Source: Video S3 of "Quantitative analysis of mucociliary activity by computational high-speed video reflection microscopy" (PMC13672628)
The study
The authors grow human nasal epithelial cells at the air-liquid interface, from healthy volunteers and people with primary ciliary dyskinesia, film the air-exposed mucus surface from above in reflected light, and develop software to measure mucociliary activity.

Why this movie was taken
It appears to be an original recording whose stabilised, temporally filtered version is Video S4. Single greyscale panel, no stain or fluorescent marker. Brightness reports local surface slope: flat spots send more light back into the objective and look brighter; inclined spots look darker. Individual cilia are not resolved. The donor, genotype and microscope are not stated for this file. Recordings of mucociliary dynamics were generally taken at 300 frames per second for 3 s, but the timing of this file is not given and about half its frames are repeats. Scale bar 100 µm.

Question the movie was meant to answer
What movement, if any, can be seen on the mucus surface in reflected light, and how is it organised in space and time?

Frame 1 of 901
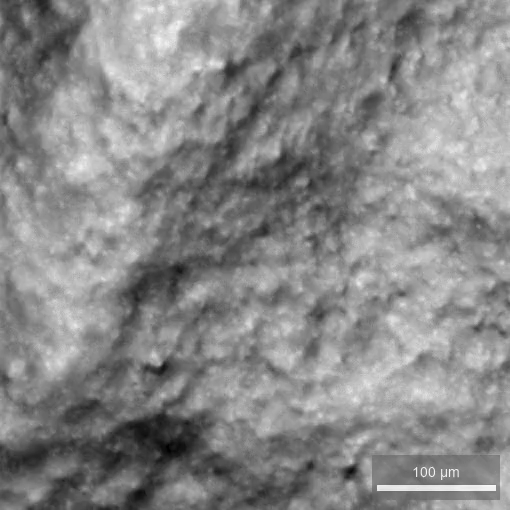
The airway epithelium here is a nasal culture with its apical side exposed to air, where multiciliated cells normally work alongside mucus-secreting cells. In such epithelia, dynein motors bend each cilium through a fast power stroke and a slower recovery stroke, usually at around ten beats per second. The cilia sweep through a thin periciliary liquid and push on the mucus gel above, and coupling between neighbours can organise the beats into travelling metachronal waves. In primary ciliary dyskinesia, defects in the ciliary machinery weaken, distort or abolish that drive. The recording asks whether beating hidden beneath the mucus reaches the air surface as measurable tilting, and over what distances it is coordinated.

At this moment the mucus surface is uneven on two scales. Broad sloping bands, darker because they tilt light away from the objective, run obliquely between flatter regions 100 µm or more across, while finer bumps and creases roughly 5–20 µm wide cover both. The fine relief is close to the size of cells or small cell groups, so it may partly follow the epithelium below, but gel strands or wrinkles could produce it too. One still cannot separate fixed relief from a passing ripple, so ciliary activity, transport and donor health remain open.

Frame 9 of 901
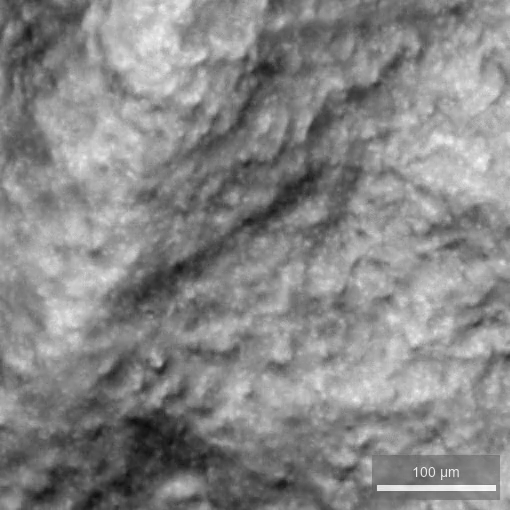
The mucus surface is actively changing shape, with neighbouring patches tilting together over distances far longer than one cell. Between the broad flatter regions, separate short creases strengthen and join into one oblique slope roughly 200 µm long, while other creases nearby fade or are redrawn. Beneath it, many multiciliated cells are probably pushing on the gel in a coordinated way, with the elastic mucus linking their strokes into one long deformation.

A small notch just beyond the lower end of this slope stays almost in place, and so do the largest light and dark regions. This answers part of the earlier question: fixed relief and fast tilting are superimposed. It also argues against whole-sample shift and shows no clear bulk transport so far. If playback follows the usual 300 frames per second, the change took about 27 ms, a fraction of a typical beat. The long slope mostly strengthens where it lies, but the fine relief across the field shifts together by about 4-6 µm, away from the dark, steep region beyond the notch. That is a first sign of a travelling deformation; whether it repeats is not yet shown.

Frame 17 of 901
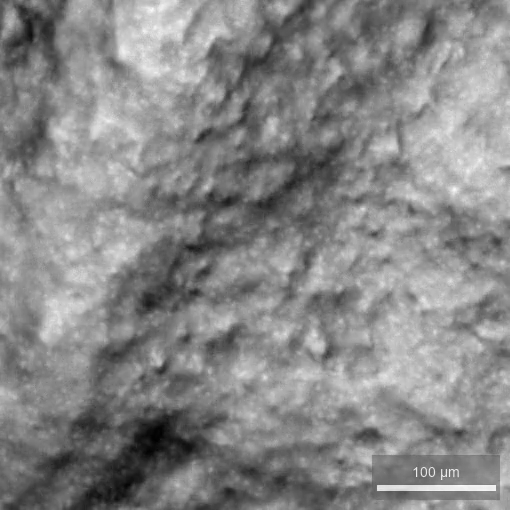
The mucus surface is losing the long coordinated tilt it had just formed: the continuous oblique slope splits into shorter patches, roughly 20-60 µm long, before any full cycle can be recognised. As it breaks up, the relief along it also advances by about 8 µm, away from the steep region below the notch, and most of the field shifts the same way at nearly 1 µm per frame. Many places that sloped at the start are now flatter, and the reverse, as expected about half a cycle into a beat. The ciliated cells beneath are probably beating slightly out of step, so that short wavelets travel through the gel; loss of step along the slope or elastic relaxation between strokes could break its length.

Other patches change differently. The steep region below the notch darkens slightly, and a crease beside the notch lengthens into a border between smoother and rougher mucus. The notch itself still holds its place, so bulk transport remains undetected over so short a time. The earlier 27 ms estimate is less secure than it sounded, because repeated frames leave the true interval uncertain, so no beat frequency can be read yet.

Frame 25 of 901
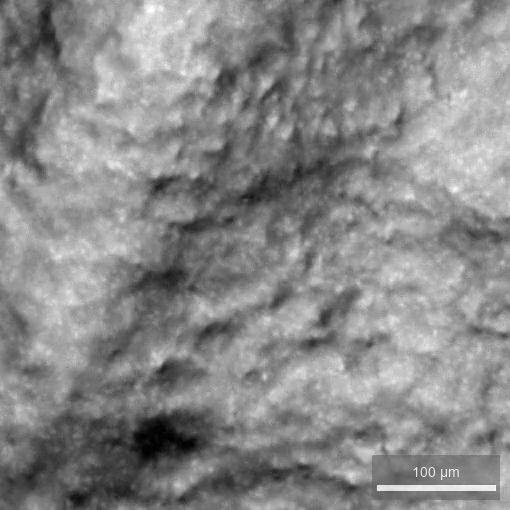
The mucus surface is reorganising rather than simply relaxing. While some slopes flatten, others steepen at the same time, as expected if separate cilia-driven patches keep working on the gel out of phase. The long tail of the steepest slope, below the notch, levels out and leaves a compact patch about 50 µm across, and a curved slope over 100 µm long sharpens beside it. In the middle of the culture, scattered relief gives way to short, similarly tilted creases, mostly 20-40 µm long.

These creases do not only grow in place. The relief around them advances by about 12 µm over the eight frames, in the same direction as before, and the upper part of the culture moves likewise. Local metachronal activity, smoothed by elastic mucus, now fits better than isolated patches pulsing on the spot, although each wavelet changes shape so quickly that no front can be followed across the field.

The notch broadens into a larger slope, but its bright rim and dark side can still be recognised at the same place. It therefore remains a usable landmark, and no shared drift is evident over so short a time. Neither a repeat nor a beat frequency can be established yet.

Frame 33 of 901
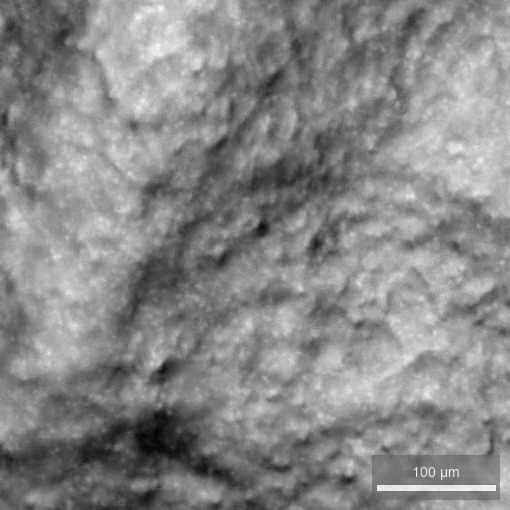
The mucus surface is returning toward the shape it had at the first frame, the first clear hint that its deformations recur. Short slopes along the middle of the culture line up into a steeper oblique band whose continuous lower part is about 100 µm long and ends just short of the notch. This matches the opening pattern far better than the long slope seen at frame 9, which belongs to a different stage. The likeness extends over most of the field, so chance realignment is unlikely, and cilia completing one beat are the simpler explanation. It is only partial, and one return is too little for a secure frequency.

The relief again advances as it rebuilds, at nearly 1 µm per frame away from the steepest patch, so the recurring pattern is probably a set of short travelling wavelets. Beside the band, two compact pits or steep spots about 10 µm wide deepen while the creases just below them fade, and the curved slope near the steepest patch breaks up. The notch sharpens again close to its old position, so it was masked rather than carried away quickly. The steepest patch also holds its place while its flanks are redrawn. Fast oscillating tilt is thus laid over persistent relief; slow transport would be too small to see in one cycle.

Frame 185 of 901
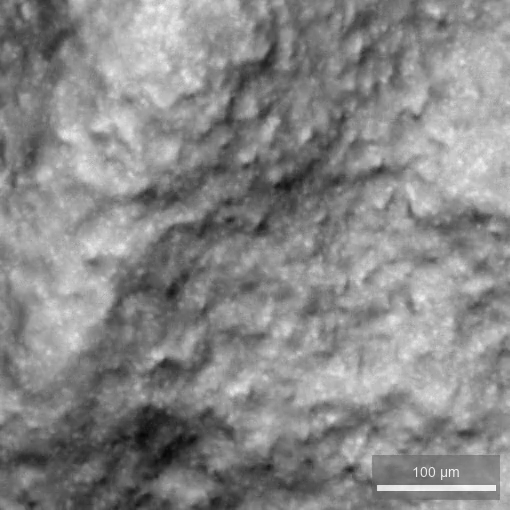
The mucus surface is being driven rhythmically: over about 33 frames it runs through a set of slopes and comes back to a recognisably similar pattern. In the oblique slope through the middle of the culture, a compact steep spot spreads into a broader band, softens, then re-forms nearby. The steepest patch below the notch meanwhile consolidates, arches outward and breaks up again. This supports coordinated ciliary beating; the partial return seen earlier was one such cycle.

If the 901 frames span the usual 3 s, the rhythm is roughly 9 Hz, within the usual range for nasal cilia, but the uncertain timing keeps this provisional. Recurrence is imperfect, perhaps because the gel rearranges or cell groups slip in phase. Throughout the cycle the slopes advance away from the steepest patch, about 14 µm in 12 frames along the central slope, and lose their identity before they could cross the field.

The large flat regions and steepest patch stay put over several cycles, so the sample itself is still. The notch does not: it has crept about 5 µm from its starting place, in the direction the slopes travel. This may be the first trace of slow mucus transport beneath the fast waves, although a migrating crease would look the same.

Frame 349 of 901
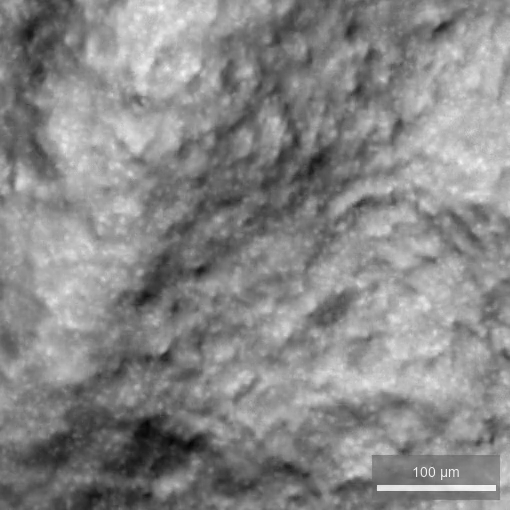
The mucus surface is still being driven with the same roughly 33-frame period about five cycles later, so the ciliary rhythm is holding rather than slowing or dying away. Right of the central slope, a steep oval patch about 40 µm long shrinks and nearly vanishes, then regrows in place before the end of the cycle. The similar period with different local timings suggests that ciliated patches share a frequency but not a phase, linked through the elastic gel.

Along the central slope the relief advances away from the notch, by about 17 µm in 12 frames. As one steep part fades ahead, another strengthens nearer the notch, so the peak of tilt seems to jump backward while the relief itself keeps moving forward. That resembles a train of short one-way metachronal wavelets more than mucus rocking between two sites.

Fine creases are redrawn since the last note, but the broad flat regions and steepest patch keep their places. The notch continues its slow creep, now about 10 µm from where it began, and in the same direction as the wavelets. It keeps its form while it moves, as expected of a mucus feature carried with the gel, though one feature cannot establish general transport.

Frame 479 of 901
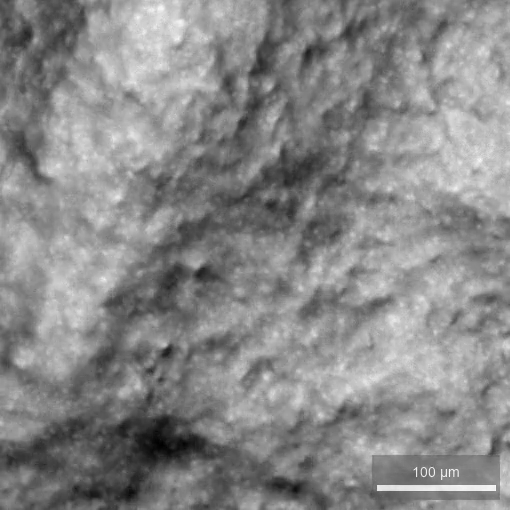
The cilia are still driving the mucus at the same roughly 33-frame rhythm about four cycles later. The oval patch right of centre again steepens partway through the cycle, almost as strongly as before, and weakens by its end. Its site therefore keeps answering the beat, although the creases around it differ each time, probably because the gel folds differently from beat to beat.

Within this cycle a steep lower spot on the central slope broadens into an arched band while new steep spots appear nearer the notch. The relief between them moves only one way, away from the notch, by about 19 µm in 12 frames. The apparent backward step is therefore best read as a new wavelet replacing an old one, so neither rocking nor a separate recovery phase need be invoked. Scalloped ripples also sharpen and smooth along the upper flat region, so it is not truly still.

The steepest patch and the broad flat regions hold their places, but the notch is now about 14 µm from its starting point. Its creep has been steady, at about 1 µm per beat, and follows the direction of the wavelets. Each beat may push the gel forward by a small net step.

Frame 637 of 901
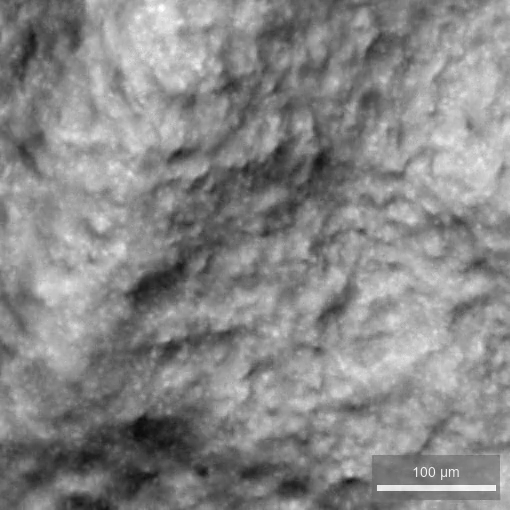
The ciliary drive persists about five cycles later at the same roughly 33-frame rhythm, but different parts of the mucus are at different stages of it. As the slope nearest the notch spreads from a compact patch into a long arched band, a second slope about 130 µm away concentrates and then stretches into a thin crease.

The central relief creeps about 18 µm away from the notch over 12 frames. A new steep spot then appears behind while the old band is still fading. That overlap again shows replacement rather than backward motion, so short travelling deformations, probably from locally metachronal cilia, fit better than simple rocking.

The steepest patch and the broad flat regions remain. The notch is sharp early in the cycle, fades to a faint spot as the surrounding surface levels, then re-forms within a crease, so its contrast depends on the stage of the beat. It has now moved about 21 µm from its starting place. That slow, one-way creep fits transport of a mucus feature in the direction of the waves, although the fine relief elsewhere is redrawn so quickly that its own transport is hard to see.

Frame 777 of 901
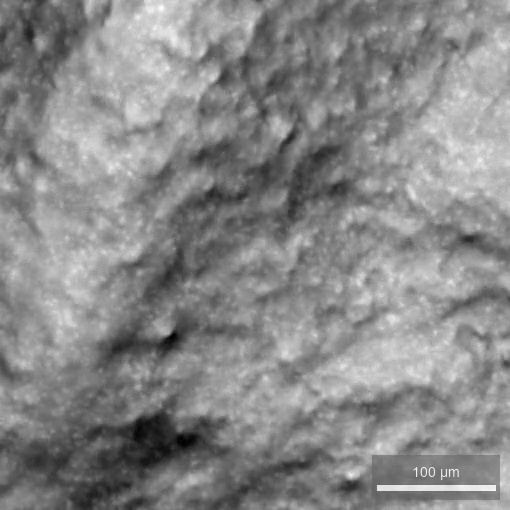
The ciliary rhythm continues about four cycles later at the same roughly 33-frame period, and the deformation of the gel still looks like short travelling waves. The long central slope creeps about 20 µm away from the notch over some 12 frames. A new steep patch then builds behind it while the old band is still present, supporting replacement over rocking. Right of centre, at the oval patch's site some 140 µm from the notch, another slope appears, peaks within roughly 8-12 frames and then fades. At its peak, the slope beside the notch is still weak, so patches again appear to share a frequency but differ in phase.

The notch is sharp and deep as the slope beside it strengthens, but it is not anchored. It lies about 25 µm from where the movie began and has advanced about 4-5 µm since the last note, or about 10 µm/s on the provisional timing. The notch therefore behaves like a mucus feature carried slowly with the waves, while the steepest patch behind it stays where it was and probably reflects fixed relief below or a tethered part of the gel.

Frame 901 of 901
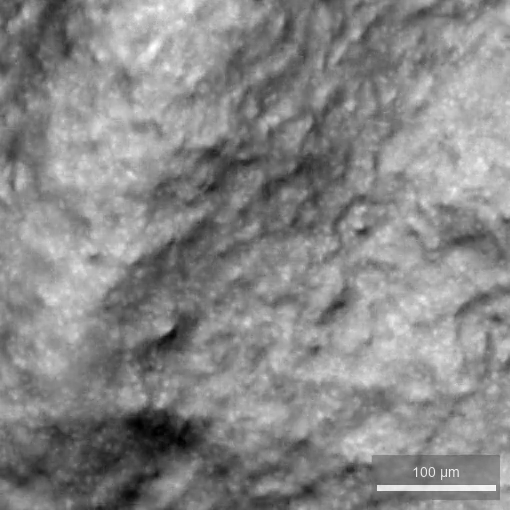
The cilia drive the gel at the same roughly 33-frame rhythm to the end of the recording, about 27 cycles in all, without visible slowing. The steep oval patch right of centre fades by mid-cycle and returns within about 10 µm, as it did in earlier cycles, so this site answers the beat repeatedly even while finer creases are redrawn. The central slope again advances about 20 µm away from the notch over some 12 frames while a new slope steepens behind, supporting short travelling deformations.

The notch softens mid-cycle and sharpens again, but across the recording it has moved about 27 µm along a nearly straight path. It is not alone. A broad ridge on the same side of the culture as the steepest patch, well to its right, has shifted the same way by a similar amount, and slowly changing fine relief over most of the field drifts in that direction at about 0.04 µm per frame. The largest slopes and the steepest patch stay put, so the sample has not moved; the mucus is probably sliding slowly over fixed relief.

Beating therefore reaches the air surface as wavelets travelling mainly one way, accompanied by slow transport. Sustained rhythm argues against complete ciliary immotility, but cannot exclude milder primary ciliary dyskinesia.

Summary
The epithelium drives its mucus into rhythmic tilting, probably by ciliary beating transmitted through elastic gel. The whole surface cycles with a period of about 33 frames (roughly 30-38), already between frames 1 and 34 and still at frame 901, about 27 cycles. That is 8-10 Hz if 901 frames span 3 s. The pattern returns only partially each time, because patches differ in phase and fine creases are redrawn.

The tilting travels. In every part of the field and every interval examined, relief advances mainly one way, away from the side holding the steepest patch, at about 1-1.5 µm per frame. About 80% of the rhythmic signal moves with that direction. The wavelets are short, mostly 30-60 µm apart, and lose their identity within a cycle.

A much slower drift runs the same way. The notch crept about 27 µm over the movie, a broad ridge moved similarly, and slow fine relief over most of the field drifted at 0.03-0.04 µm per frame, or 10-12 µm/s on provisional timing. The steepest patch and flat regions stayed fixed, so the sample did not move.

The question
Three kinds of surface structure are visible: standing relief, fast travelling wavelets, and slow drift. The wavelets are organised locally, in creases tens of micrometres long that sometimes join into slopes of about 200 µm, with a shared rhythm, differing phases and one prevailing direction. No single front crosses the field.

Slow drift is shared by separate features across most of the culture, so mucus transport is the likely reading. It is not proven, because surface creases could migrate without carrying gel. Absolute speed and frequency await confirmed timing. Sustained rhythm argues against complete immotility but cannot establish a healthy donor.

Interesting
1. Wavelets and drift share a direction, but wavelets are roughly 25-45 times faster. In excised mammalian tracheas, waves also run nearly along mucus transport, at only about 4-8 times its speed (PMC8827335). Each beat here may advance the gel by little more than 1 µm, perhaps because mucus in a closed culture is thick or tethered; that is a guess. Beads on and within the mucus, filmed alongside the slopes, would test it.

2. The steepest patch persists while its borders are redrawn each cycle and smaller relief slides nearby. It could overlie uneven epithelium, thicker mucus or a tethered strand. Persistence is clear; its cause is a guess. Optical coherence tomography, then mucus removal and staining for cilia and secretory cells, could separate these.

3. Fine creases change between beats although rhythm and direction persist. Short-lived, disordered wavelets are also described in excised airways (PMC8827335), so this may be normal metachrony rather than a fault. Gel elasticity or slipping phase between ciliated patches could cause it. Filming before and after a mucolytic, with phase maps compared against cilia imaged directly after washing, would test both.

